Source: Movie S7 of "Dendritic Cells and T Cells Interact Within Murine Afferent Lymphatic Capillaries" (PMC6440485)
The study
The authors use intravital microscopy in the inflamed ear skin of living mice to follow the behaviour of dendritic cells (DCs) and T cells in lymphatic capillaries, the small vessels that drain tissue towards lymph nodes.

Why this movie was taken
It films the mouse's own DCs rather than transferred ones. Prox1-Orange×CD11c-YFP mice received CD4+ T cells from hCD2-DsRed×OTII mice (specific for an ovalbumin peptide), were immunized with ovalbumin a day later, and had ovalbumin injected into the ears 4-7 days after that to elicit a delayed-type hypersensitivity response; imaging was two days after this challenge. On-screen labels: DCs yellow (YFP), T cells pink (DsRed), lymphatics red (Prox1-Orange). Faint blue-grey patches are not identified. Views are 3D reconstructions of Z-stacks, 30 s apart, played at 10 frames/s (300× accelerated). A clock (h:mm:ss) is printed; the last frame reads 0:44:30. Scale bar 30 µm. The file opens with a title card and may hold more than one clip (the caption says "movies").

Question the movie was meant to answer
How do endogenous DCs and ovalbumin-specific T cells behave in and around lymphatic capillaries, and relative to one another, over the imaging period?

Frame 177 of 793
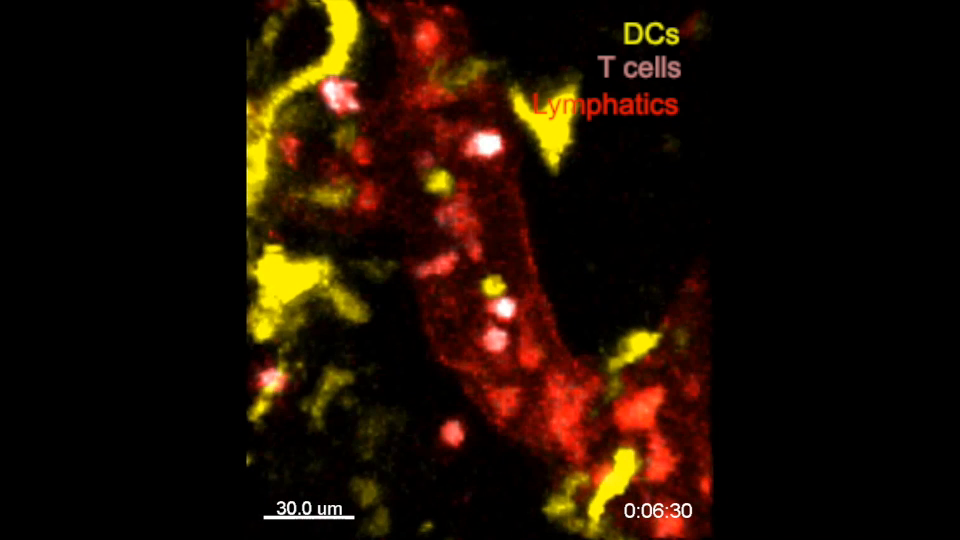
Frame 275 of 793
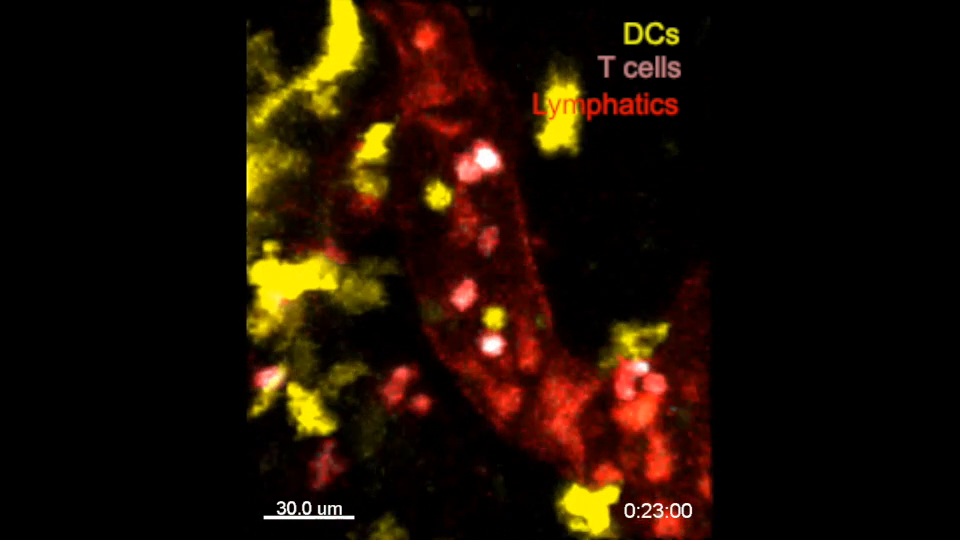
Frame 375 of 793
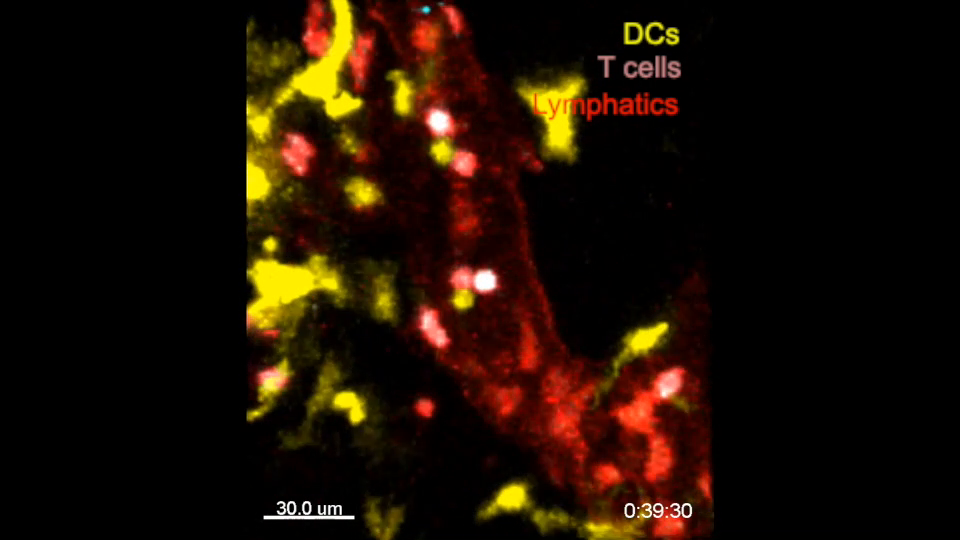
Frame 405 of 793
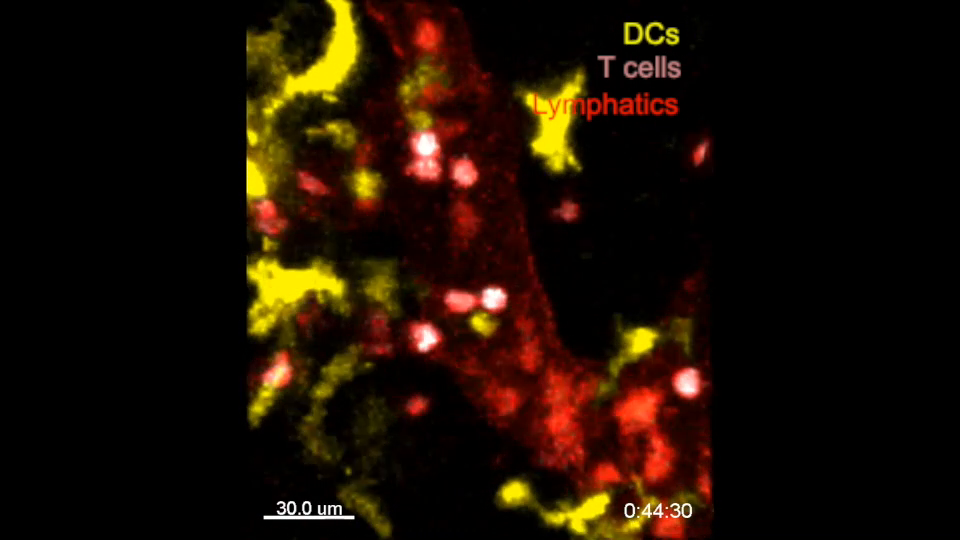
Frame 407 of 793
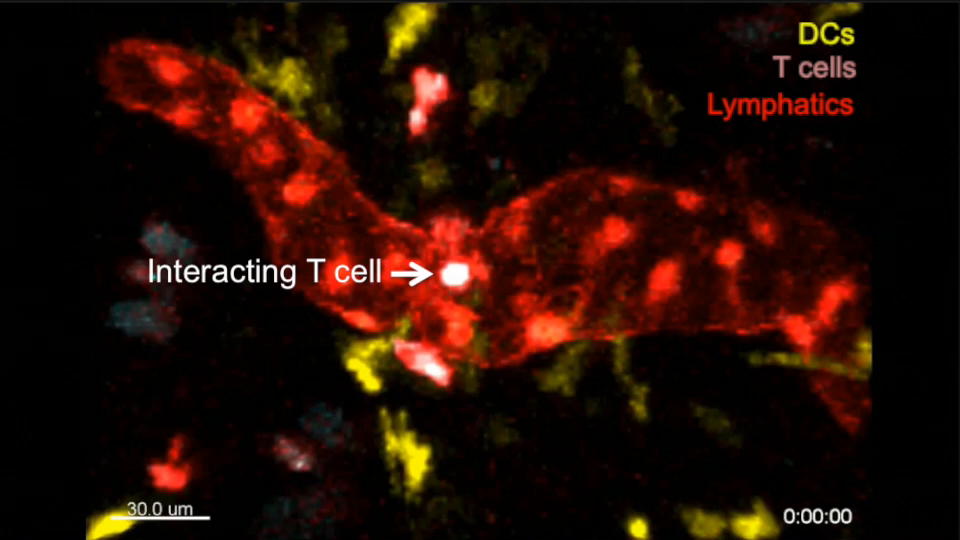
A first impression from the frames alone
DC-T cell pairs come apart by more than a cell diameter, then the same cells appear to find each other again. Seen: the lower pair opens to about 14 µm at 9:30 and is in contact by 10:30. The upper DC parts to about 14 µm at 34:00, reverses and rejoins. In the second vessel the gap reaches about 17 µm near 42:00, then both cells stretch toward each other and touch by 44:30. Three of three closely followed DCs do this. Inference: the partners may stay linked by membrane tethers too thin or dim to see, or sense a short-range chemokine, so the unit is an elastic pair and not a series of chance contacts. Confinement in a narrow vessel and shared wall adhesion are the main alternatives. Only three DCs were followed and identity was kept by eye.

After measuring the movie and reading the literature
Immune-cell pairs briefly part and touch again
In films of two small lymph vessels in mouse skin, all three dendritic cells followed parted from a touching T cell by about 5-7 µm for two or three minutes and touched it again, but one of them later left for another T cell, and whether anything ties or draws the cells together was not tested.

The tests that would decide the proposed mechanism could not be run: no 3D data, non-specific T cells, membrane label or blockade are available. The cause of re-contact is therefore untested, and what follows concerns three DCs in two chosen clips.

What is seen: dendritic cells (DCs) and T cells crawl inside lymphatic capillaries. Three of three followed DCs open a gap from a touching T cell and meet the same cell again. Centre distances peak at 14.0, 14.0 and 17.3 µm, near 9:30, 34:00 and 42:00. The size was overstated: projected edges part by only 5.3-6.8 µm, less than one T-cell diameter, for about 2-3 min. The upper DC later leaves its T cell, attaches to another and has not returned when the clip ends. So 3 of 4 identified separations closed. Other partings of that DC early in the clip could not be scored because the partner's identity was not followed.

Why they meet again is inferred. In the second vessel the T cell had roamed the same patch for 20 minutes before the DC came, and pairing the tracks at wrong times gives contact distances at least as often. Sharing a small area could suffice. Two measurements go the other way. Distances of 15 µm or more in that vessel are rarer than in shuffled tracks (2/42 against 161/683). The lower pair in the first vessel stays together more than any shuffle (87% of frames under 10 µm, best shuffle 69%), moves partly in step, and comes back from wider distances more often than its shuffles, as simulated spring pairs do, though those time points come from very few openings and one is a tracking error. Adhesion while touching would also produce this. No clear bridge crosses the gaps, but a faint one could be hidden.

In four other movies, at most one shows a loose, unmeasured parallel with uncertain T-cell identity; the mobile pair in Video_6 is together in all sampled frames.

The source paper, the nearest work opened, already allows for this behaviour. Its Methods merge contacts with the same T cell across gaps of up to 2 min; Fig 4B shows the lower pair apart at 10', and Fig 4C plots interrupted contacts. It does not analyse return. Other papers were read only as abstracts. I judge ordinary, adhesive contacts in a confined space most likely (about 70%); a coupled pair is possible but not shown. Re-encounter analysis in 3D across the paper's 67 DCs would be the test.

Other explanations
(a) Contact never fully lost: thin processes or out-of-plane contact bridge at least one gap (about 15%). For: DC process at frame 781; ambiguous red signal between the cells at frame 341 (R about 180), where a static reddish wall object also lies. Against: mid-gap yellow only 10-15 of 255 at frames 195 and 197; no clear bridge at 775 or 777. A tether below display threshold cannot be excluded.

(b) Short-range chemical cue or elastic pair (about 10%). For: 3 of 3 counted openings closed; points (i)-(iv) in the best explanation. Against: 1 later separation not closed by the clip end; clip-2 drift at 13-15 µm is weaker than shuffled (-0.27 against -1.60 µm per step) and at 15-20 µm similar (-1.85, n=2, against -1.46); step directions in the last closure are mixed.

(c) Artefact such as swap, drift or duplicates for the main events (about 5%): identities continuous by eye, duplicates removed.

(d) Selection, acting on top of any of these: clips were chosen to show 'interacting' cells and clip 2 ends as contact returns, so 3 of 3 is inflated.

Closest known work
Nearest paper opened: PMC6440485, the source. Same movie and pairs; brief same-partner gaps are built into its contact rule. What remains beyond it: only the gap sizes and durations in three pairs, and the untested idea of a coupled pair. Seen only as search abstracts, not opened: PMC6743022 (transient to arrested T-DC contacts by antigen load, lymph node); PMC5775504 (durable interaction without a stable synapse, in vitro); PMC6579912 (model of T-to-DC attraction, lymph node); PMC6682365 (ICAM-1 and stable OT-II-DC conjugates, lymph node). None of these abstracts describes same-partner re-contact in lymphatics; that does not establish absence.

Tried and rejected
First clip-2 tracking locked on to static label text, discarded and redone in a check. Frame-161 opening rejected as a swap. Mid-gap profiles: no clear bridge at 195, 197, 775, 777; ambiguous at 341. Simulations: time under 10 µm and distance spread did not separate spring from uncoupled pairs; the return rate and far-distance fraction did lean that way, on two runs each, and were not run on the upper pair. Tracked white T against lower T (57 µm apart) was too distant to be a useful control. Upper white and pink T cells stayed 13-26 µm apart after 29:00 with no clean re-contact, so no T-T return rate was obtained; this gives no support to the idea that any neighbouring cells return.

